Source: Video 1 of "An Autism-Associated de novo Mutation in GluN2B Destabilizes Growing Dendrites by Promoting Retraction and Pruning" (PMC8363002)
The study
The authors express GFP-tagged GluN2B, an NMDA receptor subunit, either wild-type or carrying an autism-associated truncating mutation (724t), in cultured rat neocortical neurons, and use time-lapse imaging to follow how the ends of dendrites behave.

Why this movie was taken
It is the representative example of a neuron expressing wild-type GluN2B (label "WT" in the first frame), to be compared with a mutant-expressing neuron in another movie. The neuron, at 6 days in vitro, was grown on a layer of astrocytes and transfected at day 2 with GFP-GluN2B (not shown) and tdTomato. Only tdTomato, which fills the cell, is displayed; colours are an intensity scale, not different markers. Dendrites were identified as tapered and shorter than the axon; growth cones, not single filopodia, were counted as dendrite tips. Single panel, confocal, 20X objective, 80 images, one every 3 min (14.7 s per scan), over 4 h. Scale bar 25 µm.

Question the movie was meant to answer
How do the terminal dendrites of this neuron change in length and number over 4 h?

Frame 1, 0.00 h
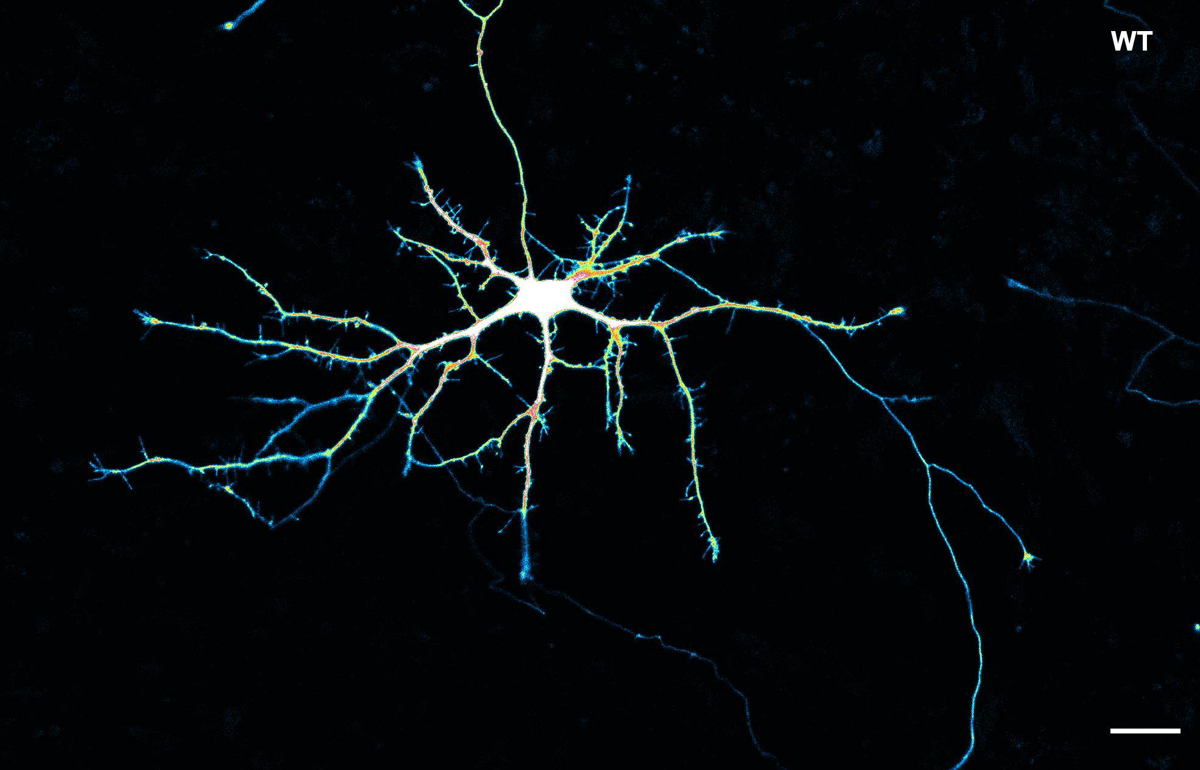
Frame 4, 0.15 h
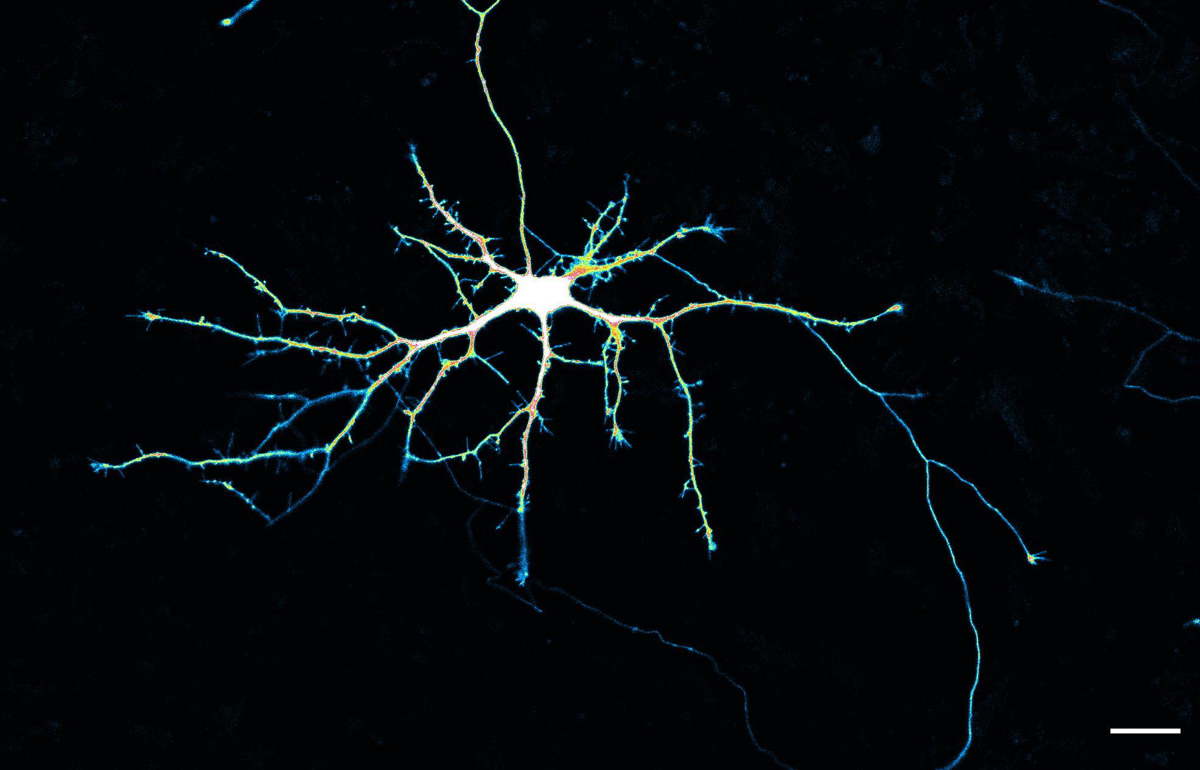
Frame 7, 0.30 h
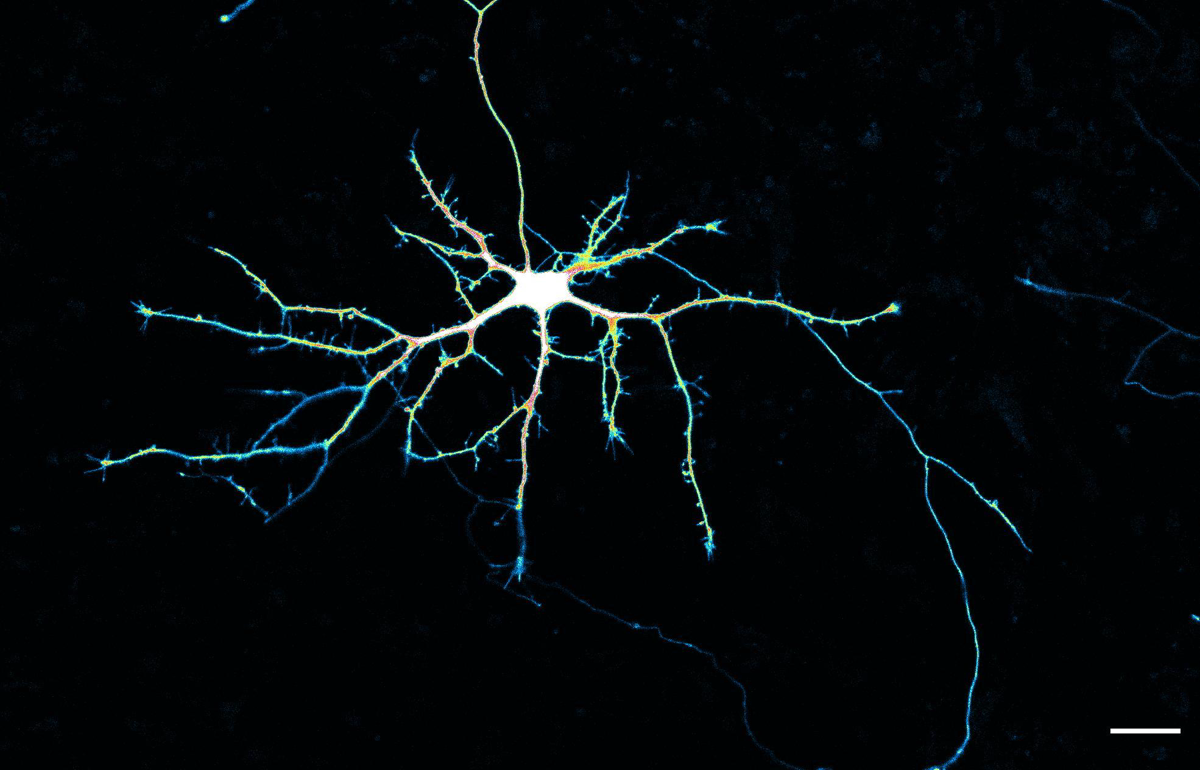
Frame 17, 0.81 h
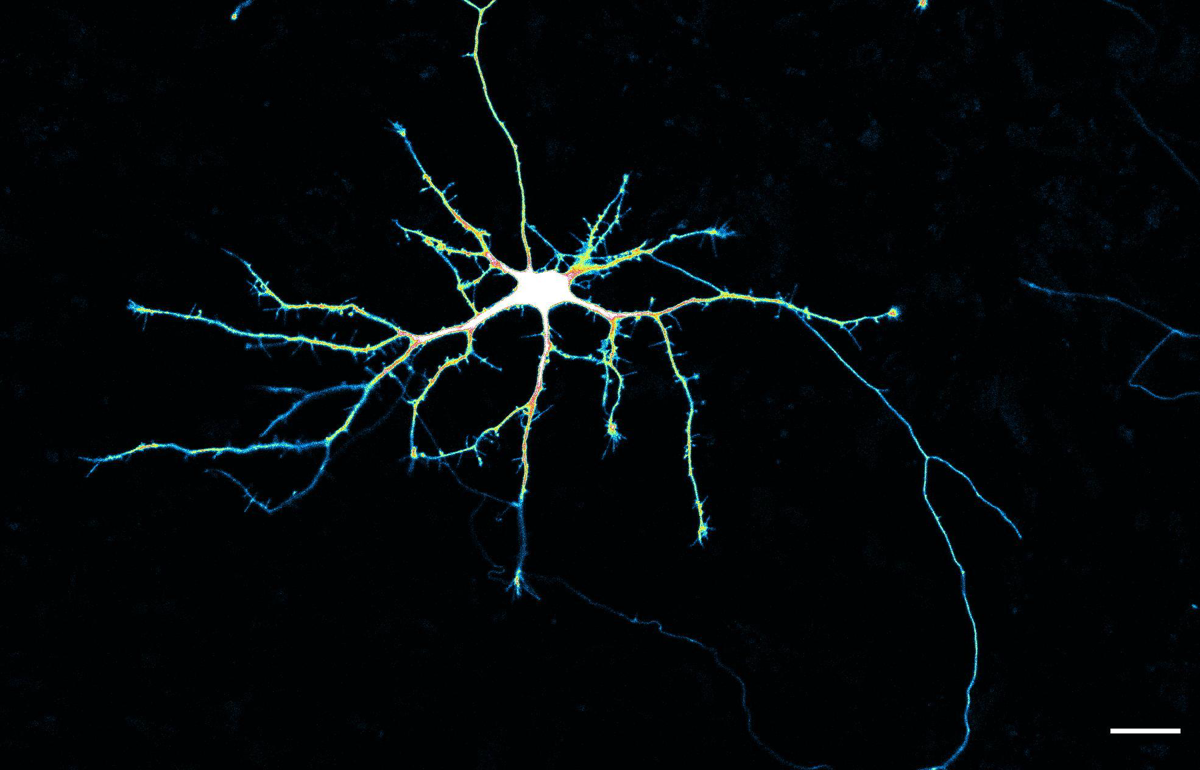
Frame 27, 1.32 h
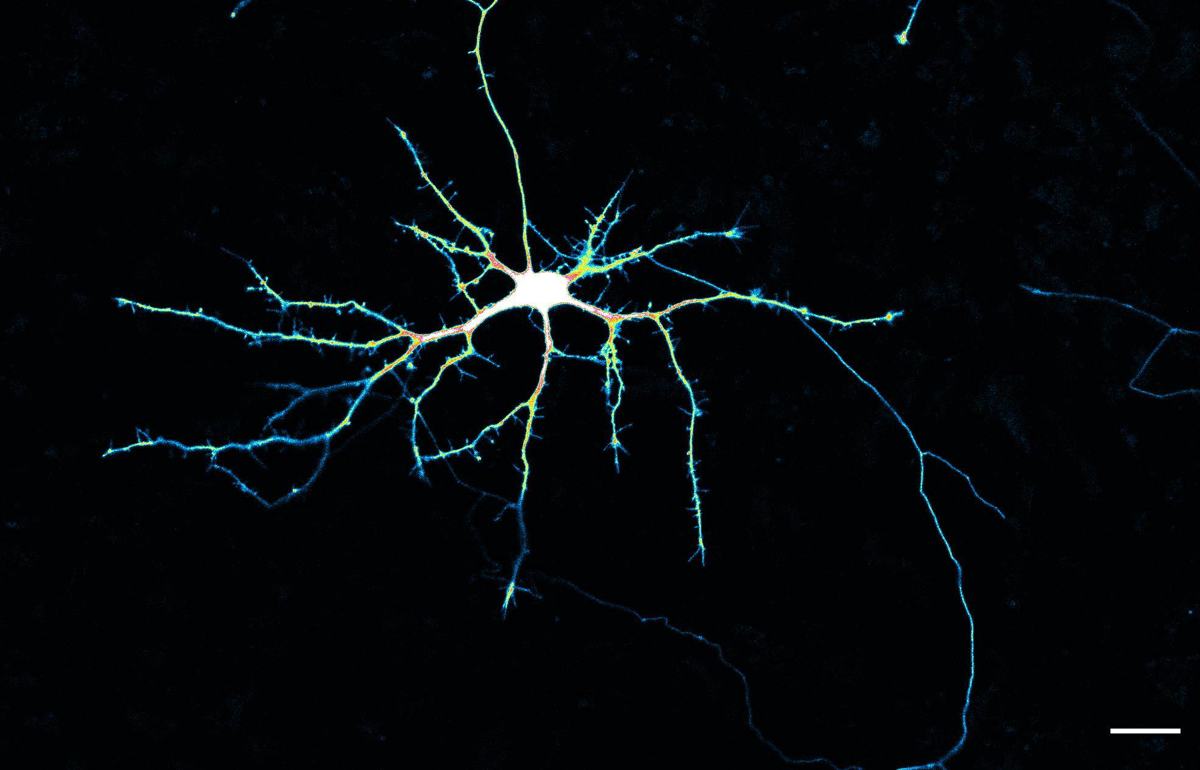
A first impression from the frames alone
Two sister tips dwell together for over an hour, form one spiky node, then resume growth almost together. Seen: the two tips meet in the first frame and stay at one point until about 1.3-1.5 h. From about 0.6 to 1.2 h the meeting point carries a bright, spiky, growth-cone-like node. The tips then separate past each other, and both lengthen from about 1.6 h. The earlier notes used the crossing only as evidence for weak self-avoidance. They did not stress the long shared pause or the near-simultaneous restart. Inference: contact may hold both growth cones and then release them, which differs from both repulsion and indifference. Overlap at different depths or coincidence could also explain it.

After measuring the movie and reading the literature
Touching sister dendrites linger, then grow past each other
In one nerve cell, two growing branch ends overlap for over an hour and then grow past each other, but ends not seen at such a meeting can pause about as long, so the film does not show that touch holds or releases them.

The deciding tests could not be run: one optical plane cannot show touch, and one cell cannot show that touch changes growth. What follows is a case description.

In this young cortical neuron, the tips of two dendrites of the same cell already overlap in the first frame, below and left of the soma. For about 1.3 h they make an angular, spiky node; then each grows past the other, leaving an X that lasts to the end. The first reader saw this correctly in outline.

Some details change. The node is not fixed: one shaft slides sideways by about 3.6 um by frames 31-35. The node gains little total signal, and its peaks are near saturation, so its brightness says little. The restart is loose: fits put the descending tip at frames 24-29.5 and the other at 26.5-28.5, while signal beyond the crossing appears about 24 min apart. Their speeds barely correlate (0.14), less than several unrelated pairs.

Does touching hold the tips? Seven other tips of this cell give a rough comparison. The descending tip stays within 5 um for 73 min during contact; the seven reach 73-170 min. The other tip stays within 3 um for 82 min during contact, which 3 of 7 match or exceed and 4 of 7 do not. So a pause of this kind needs no contact, but the second tip's is longer than most, and both tips speed up after crossing. The comparison is imperfect: the other tips were searched over 4 h and not each proven free of contact.

A second site points the same way as the first reader's idea. A short dendrite at upper left reaches a sister shaft near frame 10, stays to about frame 28, then crosses and ends about 18 um beyond. Against this, two tips at lower left come close to a sister trunk and do not cross in the sampled frames. That makes 2 of 4. The mutant movie gave no tip-to-tip meeting in two regions sampled.

The source paper prints both events, in Figures 1B and 2A, the latter as 'extending', and discusses neither in the passages read. The nearest paper opened shows dendritic filopodia of cultured hippocampal neurons touching for an hour or more, then retracting. What is left as new is two growth-cone stops that end in crossing, in one cell.

Verdict: meeting, pause and crossing are real; 'held, then released together' is not supported.

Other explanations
1. Contact or adhesion holds the tips and later releases them (about 25%). For: B's 82 min pause exceeds 4 of 7 comparison tips; C also stops about 1 h at a sister shaft; A's shaft shifts 3.6 um around release. Against: A's pause is no longer than any of 7; A creeps forward during contact; 2 of 4 self-encounters do not cross; the sideways shift is also seen higher on A's shaft (411 to 417 px at y436, f1-5 to f31-35). Cause untested.
2. A cell-wide or culture-wide change near 1.3-1.5 h (about 10%). For: slope changes in other tips also fall at f26-32 (2left f26.5, 6R f29.5, 8downR f31). Against: those tips slow or retract while A and B advance; fits over f7-45 favour the middle of the window.
3. Tips at different depths, pure coincidence, as the whole story (about 5%). Not excluded: one plane, 20X/0.75 NA.
4. Drift, repeated frames or display artefact: rejected for the meeting and crossing; display saturation does limit the brightness reading.

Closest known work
Nearest: PMC3788765 (passages read): cultured rat hippocampal neurons, 3-7 DIV, time-lapse; dendritic filopodia touch each other, mostly for at least 1 h and sometimes 1-24 h, then detach and retract. Same: rat culture, similar age, contact of about 1 h. Differs: filopodia rather than growth cones; retraction rather than crossing. Left as new: only two growth-cone examples, in one cell, that stop and then cross.
PMC2582457 (passages read): neurites converge on contact sites; no clusters formed by sister branches alone, read as self-avoidance. 
PMC3862581 (passages read): quantifies crossings of sister and non-sister dendrites; no tip dwell in passages read. 
PMC12578326 (passages read): parallel growth among sister branches; static. 
PMC6605669 (abstract only): worm PVD self-avoidance by retraction, the opposite outcome. 
PMC10544333 (abstract only): protocadherin same-cell dendrite interactions lead to avoidance.

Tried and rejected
Soma-to-tip geodesic length failed (wrong region coordinates, disconnected mask, gap costs); replaced by kymograph fronts. '1farleft' stall dropped: its path left the curved branch. C's broken-line onset was unstable (f17-47.5), so its crossing is read by eye plus signal beyond the sister (10% at f32). C's kymograph stall (85-88 min from f1) is partly the sister shaft itself, so it is not used as dwell time. Loss of sag in B as a sign of tension: not shown by measurement. Eight literature searches turned up no paper on dwell-then-cross of sister growth cones; this is a limited search.

